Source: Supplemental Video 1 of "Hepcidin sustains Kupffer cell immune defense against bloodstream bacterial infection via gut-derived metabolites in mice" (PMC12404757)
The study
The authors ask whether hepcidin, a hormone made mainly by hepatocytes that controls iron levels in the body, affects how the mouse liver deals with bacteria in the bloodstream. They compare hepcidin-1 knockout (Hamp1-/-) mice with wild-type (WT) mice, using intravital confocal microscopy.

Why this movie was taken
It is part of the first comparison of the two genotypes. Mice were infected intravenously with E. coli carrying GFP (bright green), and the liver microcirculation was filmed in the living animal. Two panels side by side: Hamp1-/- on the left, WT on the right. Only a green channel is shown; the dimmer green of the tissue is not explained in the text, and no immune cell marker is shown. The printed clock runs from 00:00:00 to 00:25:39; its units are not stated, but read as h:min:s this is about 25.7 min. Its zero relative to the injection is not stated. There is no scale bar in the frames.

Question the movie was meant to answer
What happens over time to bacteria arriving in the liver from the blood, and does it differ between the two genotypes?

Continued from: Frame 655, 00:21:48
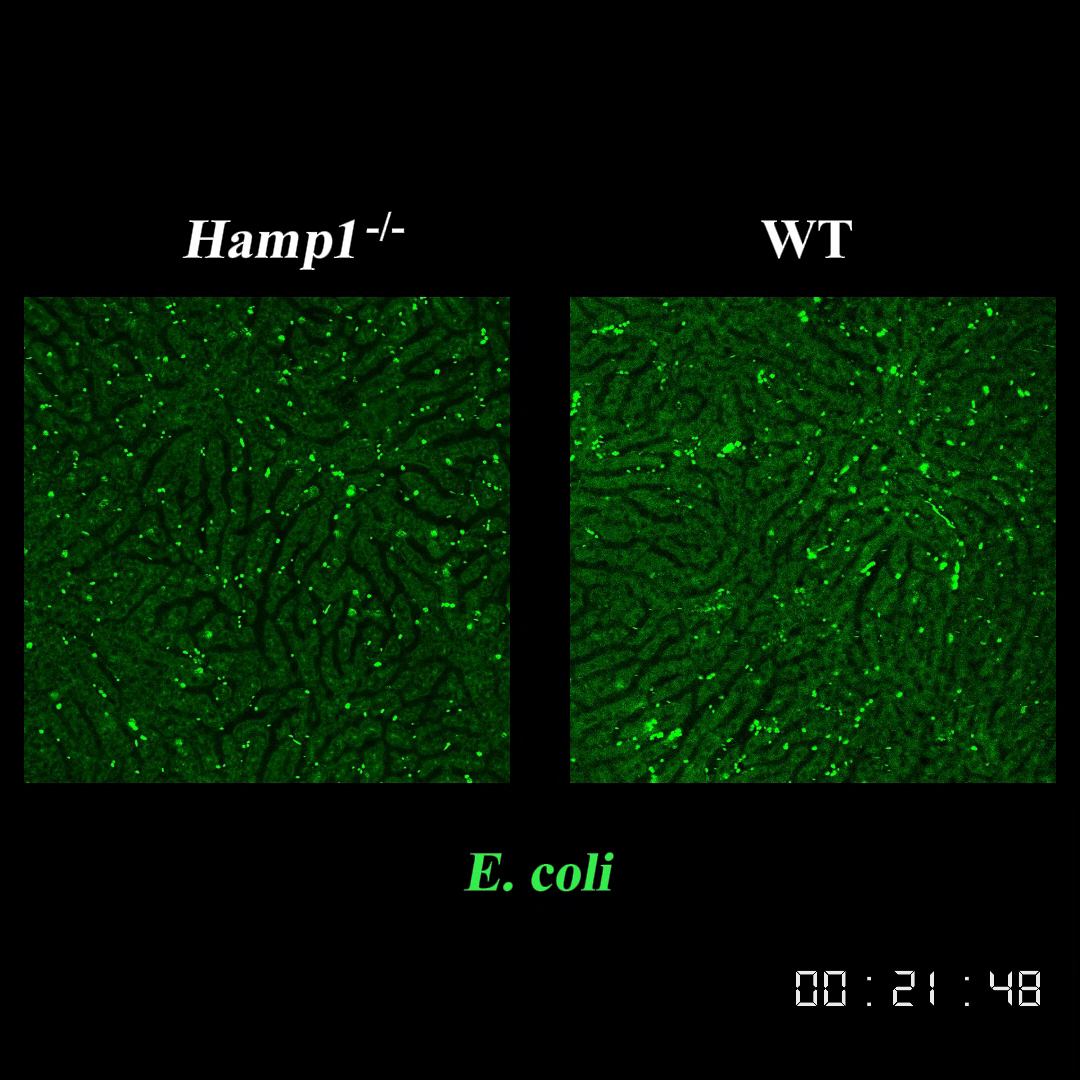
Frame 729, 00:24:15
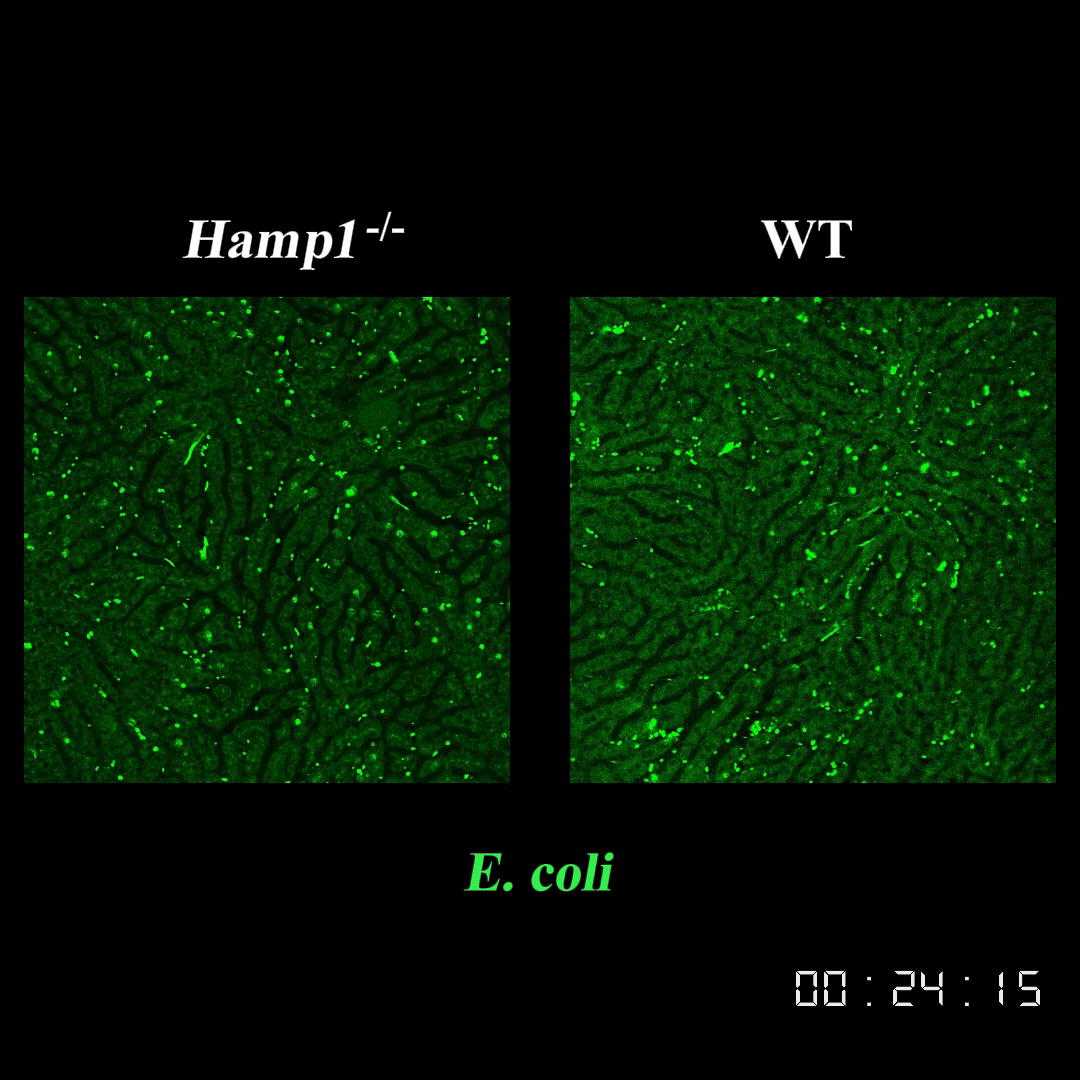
Blood is still carrying E. coli through both livers at 24 min, though far fewer than in the first minutes, and both keep bacteria at established sites. In the WT, the curved streak at 1308 s is gone by 1332 s, as expected for transit. The upper-left, mid-left, lower-left and right-hand deposits persist at their reduced size, probably bound by Kupffer cells; the lower-left looks looser at 1455 s, and one frame cannot show killing.

In the Hamp1-/- liver, the body beside the convergence and the mid-field row stay throughout, which supports stable but small-scale capture. A streak in a curved sinusoid at 1407 s is gone by 1431 s, and new elongated bodies at 1455 s are undecided.

The hepatocyte that glowed earlier now changes again. Its two nuclei stay dark until about 1344 s, then fill in over roughly 90 s until the whole cell is one smooth, evenly bright oval. Nuclei and cytoplasm becoming alike suggests that its internal compartments have broken down, probably as the cell dies, although drift to a plane without nuclei could look similar. Injury from light, anaesthesia, iron load or infection is possible; nothing ties it to bacteria.

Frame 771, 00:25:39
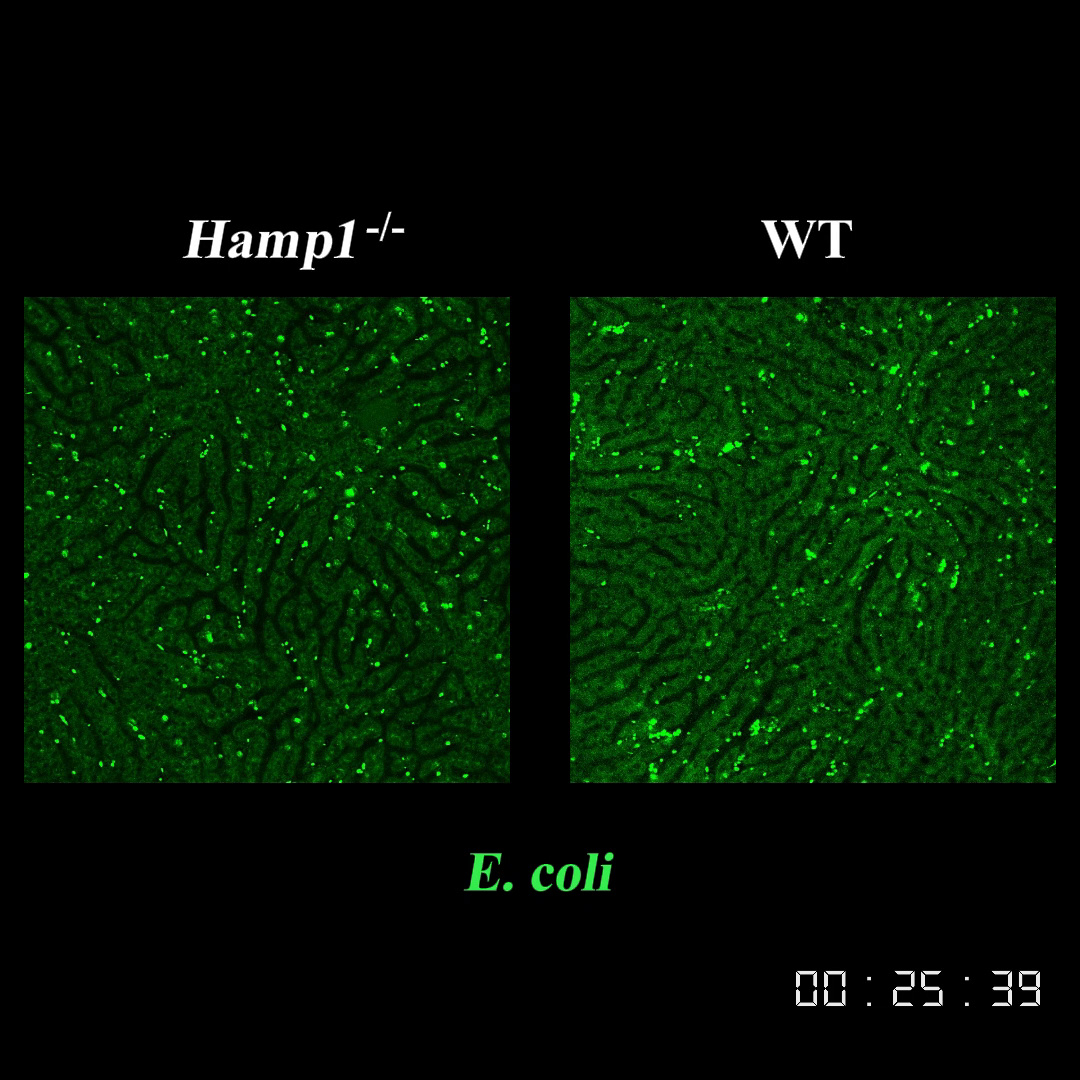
The movie ends with both livers still holding GFP-bright E. coli at established sites: large groups in the WT, mainly single cells, short rows and small clusters in the Hamp1-/-. The WT lower-left deposit looks dense at 1539 s but covers about two-thirds of its largest area, and the mid-left and upper-left ones have also shrunk since about 11 min, so some bacteria have left, faded or moved out of view. Many small new captures keep the total held area from falling.

In the Hamp1-/- liver, the elongated bodies of 1455 s are gone by 1471 s, and a streak at 1495 s is gone by 1512 s, so blood still carries bacteria. The body beside the convergence and beaded rows along sinusoids stay, supporting stable capture of few bacteria per site. The altered hepatocyte stays smooth, without visible nuclei.

Overall, moving bacteria have fallen by about half in both livers, to roughly 100 in the Hamp1-/- field and 50 in the WT. Hepcidin loss goes with smaller deposits and more bacteria still in the blood rather than absent capture, perhaps through fewer or less adhesive Kupffer cells. One field per genotype cannot establish this, and steady GFP neither shows killing nor proves bacterial survival.

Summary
Blood percolates through liver sinusoids, where resident Kupffer cells are known to seize passing bacteria. Hepcidin loss could alter this; other work finds high plasma and hepatocyte iron but iron-poor macrophages in these mice (PMC5410627). At 00:00:00 both livers already contain scattered E. coli, and short-lived streaks along sinusoids show blood carrying bacteria throughout.

WT sinusoids retain bacteria by 00:00:31 and hold many multi-bacterial deposits by 00:03:07. Held area keeps growing until about 00:10, then levels off: several of the largest deposits shrink by a quarter to a third while new small captures appear elsewhere.

Hamp1-/- sinusoids keep fewer large deposits, but held bacteria increase all through the movie, mostly as single cells, short rows and small clusters. A site beside the convergence fills and empties repeatedly until about 00:12:30, then keeps a small core while extra load comes and goes. Moving bacteria fall by about half in both livers. Near the convergence one Hamp1-/- hepatocyte with two nuclei glows, dims, then loses its nuclear outlines after about 00:22:30. GFP shows where bacteria are, not whether they have been engulfed, killed or kept alive.

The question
The movie answers the question partly. Bacteria arriving from blood either pass through or arrest in sinusoids, and the circulating share declines in both mice without disappearing by 00:25:39. At 00:03:07 the WT holds more than twice the Hamp1-/- area; late on it still holds about 1.7 times as much, in larger deposits, with about half as many bacteria still moving. The frames at 00:03:07, 00:09:24, 00:15:15 and 00:25:39 show this best, against the more similar start at 00:00:00. In a companion movie of this same Hamp1-/- field with Kupffer cells labelled, about half of the held bacteria lie on Kupffer cells, against about a sixth expected by chance; in that movie's WT field about nine-tenths do. This suggests that hepcidin supports concentrated capture by Kupffer cells, but capture is not absent without it. One field per genotype here, unequal label brightness and tissue contrast, and no measure of viability prevent a firm conclusion about the cause or about killing.

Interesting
1. WT deposits stop growing at about ten minutes although bacteria keep passing, and several then shrink. Capture sites may saturate, arrivals may thin as the blood is cleared, or held bacteria may be released or lose GFP. I am confident of the plateau, not its cause. A second, differently labelled bacterial dose, with Kupffer-cell and viability labels, would separate these.

2. The Hamp1-/- convergence site, which lies on a Kupffer cell in the companion movie, repeatedly gains and loses bacteria around a later lasting core. Weak attachment or fluctuating flow could explain this. I am moderately sure of the turnover, as focus drift contributes. In the four companion movies I compared, Kupffer-cell label covers less area in Hamp1-/- than in WT, so fewer or smaller macrophages are also possible. Fast z-stacks with plasma label, CRIg blockade and Kupffer-cell counts would help.

3. One Hamp1-/- hepatocyte brightens to nearly twice its neighbours by about 00:14, dims, and then loses the contrast of both nuclei within about 90 s. In the companion movie its background in the other channel falls at the same time to less than half that of surrounding tissue. Metabolic failure followed by cell death is my guess, with moderate confidence that the change is in the cell, since tissue contrast also declines across this whole field, probably through drift or bleaching. Membrane-integrity and mitochondrial dyes, with uninfected Hamp1-/- controls, would test whether infection or iron load is responsible.

